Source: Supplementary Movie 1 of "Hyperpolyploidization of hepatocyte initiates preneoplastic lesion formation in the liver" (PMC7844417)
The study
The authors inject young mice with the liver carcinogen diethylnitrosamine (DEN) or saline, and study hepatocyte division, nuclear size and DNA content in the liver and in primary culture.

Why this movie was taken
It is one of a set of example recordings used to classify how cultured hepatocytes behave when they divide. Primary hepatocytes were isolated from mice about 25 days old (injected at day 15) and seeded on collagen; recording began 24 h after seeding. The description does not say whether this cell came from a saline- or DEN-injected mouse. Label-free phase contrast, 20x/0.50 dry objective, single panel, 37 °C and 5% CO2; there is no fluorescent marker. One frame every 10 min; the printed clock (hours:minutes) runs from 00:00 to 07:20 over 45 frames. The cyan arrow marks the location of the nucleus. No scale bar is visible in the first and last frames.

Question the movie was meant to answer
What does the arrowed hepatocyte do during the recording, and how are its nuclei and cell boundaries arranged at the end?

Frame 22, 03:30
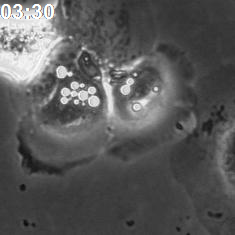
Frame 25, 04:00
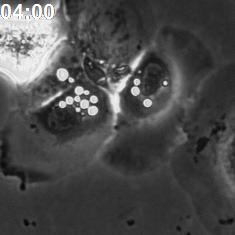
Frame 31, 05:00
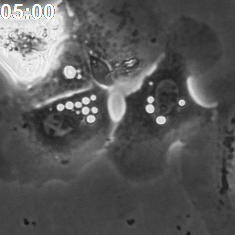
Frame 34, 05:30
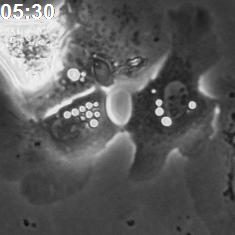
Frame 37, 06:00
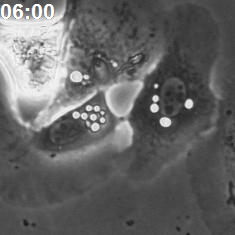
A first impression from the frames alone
A midbody-like body can be followed for nearly three hours and ends on the outer daughter, with bridge loss after the nuclei had drawn closer. Seen: a small dark body sits on the division line from 03:20, lies in the narrow bridge at 05:20-06:00, and a similar body is at the outer daughter's margin at 06:10 when the bridge is gone. That is about 3.5 h after the furrow. The nuclei approached over the half hour before the loss and separated afterwards. Established: bridges can persist for hours, and in other cultured cells a drop in bridge tension has been reported to favour abscission. Inference: this order fits abscission permitted by relaxation as well as the notes' idea of a bridge under tension that snapped. One-sided midbody inheritance by the daughter with fewer droplets would be worth counting. The body's contrast varies: a bright spot occupies the site at 04:10.

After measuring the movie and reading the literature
Midbody-like dot likely ends on one daughter
In one dividing mouse liver cell, a dark dot that is probably the midbody stays on the line between the daughters for 2 h 40 min and is then seen, in a single frame, at the edge of one daughter; the cells still separate, and the movie cannot say whether the link was cut or torn.

The tests that would settle this, midbody and ESCRT markers, fast sampling and more divisions, cannot be run on this movie, and the one available test of the relaxation idea came out against it. What follows concerns one hepatocyte.

The cell furrows at 02:30 and respreads as two daughters. From 03:20 to 06:00 a small dark body is on their boundary in 17 of 17 frames. A dark-spot detector, seeded by eye, ranks it first in 16 and second in one. Bright halo helps the score: in six frames the body is only a dark break in a bright line. As gaps open above and below, it ends in the centre of the remaining neck. This is how a midbody behaves, and fixed hepatocytes in the same paper have them, but nothing here marks it.

At 06:10 the neck is gone and a dark body lies just inside the outer daughter's margin, 15 px away; field drift is below 0.5 px. By 06:20 it cannot be detected. One-sided inheritance is likely, but rests on one frame.

Nuclear spacing over the 50 min before loss is 114, 113, 111, 112, 112 and 114 px, and droplets dip by no more than 3.5 px: no approach beyond error. Afterwards droplet spacing goes from 97 to 106, 115, 122 and 129 px. I infer that the link held the daughters until it failed. Cutting of a loaded bridge and rupture fit equally; release by relaxation has no positive support but is not excluded.

None of five other movies gives a second case. Movie 5, the other complete division, is not readable at the contact; Movies 2-4 end binucleate.

The source paper uses this movie only as an example of complete cytokinesis, though it describes midbodies and uncut bridges pulled by the daughters. The nearest known work is the same group's PMC5740157, which gives bridges of about 20-40 min in normal hepatocyte cytokinesis and 1-4 h in abscission failure. Here the body persists 2 h 40 min and the cell still separates, which looks like an exception. But an isolated neck is visible only from 05:20 to 06:00, close to their normal range, and earlier continuity is unknown. Tension, rupture and one-sided midbody inheritance are known elsewhere (29, abstracts). What remains is one unlabelled example, worth a count of bridge duration in hepatocytes that do separate.

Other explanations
(1) Abscission permitted by a fall in bridge tension: known in other cells. Against: no approach of nuclei beyond error, droplet dip at most 3.5 px. Not excluded, since spacing is a poor measure of tension and sampling is 10 min. About 20%.
(2) Mechanical rupture by spreading daughters: rapid separation after loss and a widening gap before it (right edge x=120 to 134, frames 32-37) fit. Against: separation after loss does not prove force was the cause. About 25%.
(3) Regulated cutting under load, or membrane cut earlier with only adhesion parting at 06:00: fits equally; needs markers. About 55% together.
Separately, on identity: (4) vesicle, debris or halo effect, about 15%. For: another dark particle drifts below the left daughter in frames 29-44, and halo adds contrast in 6 of 17 frames. Against: association with the line in 17 of 17 frames and central place in the neck. (5) The body of frame 38 is a different one, about 20%. For: 15 px jump in 10 min and loss by frame 39. Against: no equal spot remains in the gap.

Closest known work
NEAREST, opened: PMC5740157 (passages read), same group's earlier study and the source of the definitions. Time-lapse of primary hepatocytes from 3-week-old mice: the intercellular bridge is normally transient, about 20-40 min, in normal cytokinesis, but 1-4 h in cells that fail abscission; midbody pErk shown in fixed cells. Same: cells, culture, bridges lasting hours. Different: here a body on the contact lasts 2 h 40 min and the cell still separates. But the isolated neck is seen for only 40-50 min, near their normal range, so a conflict is not shown.
PMC9730121 (review, passages read): bridge tension, inhibition of abscission by high tension, release of tension, ESCRT-III cutting on one side first, traction rupture. Other cells, with markers.
PMC5823655 (passages read): fibroblasts that lost midbody proteins part by migration-driven rupture after hours. Here a body remains visible.
PMC11090133 (passages read): human hepatocyte organoids regress late after losing midbody anchorage; opposite outcome.
PMC7994562, PMC6174351 (abstracts only): one daughter inheriting the midbody is standard.
LEFT AS NEW: one unlabelled example in a primary mouse hepatocyte, with its timing.

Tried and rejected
Nuclear approach before loss: within error for nuclei, at most 3.5 px for droplets; came out against the finding. Automatic neck thickness and gap width: left edge contaminated by droplets, neck threshold failed in several frames; only the right gap edge is used. Following the body after frame 38: undetectable in 39-41. Dark particle near the left daughter in frames 29-44: separate, as it coexists with the body. Detector on Movie 5: several equal candidates from bright-edge effects, uninformative; so it was not validated on a second midbody. Drift as cause of the 37-38 jump: under 0.5 px. No micrometre values, because Movie 1 has no scale.

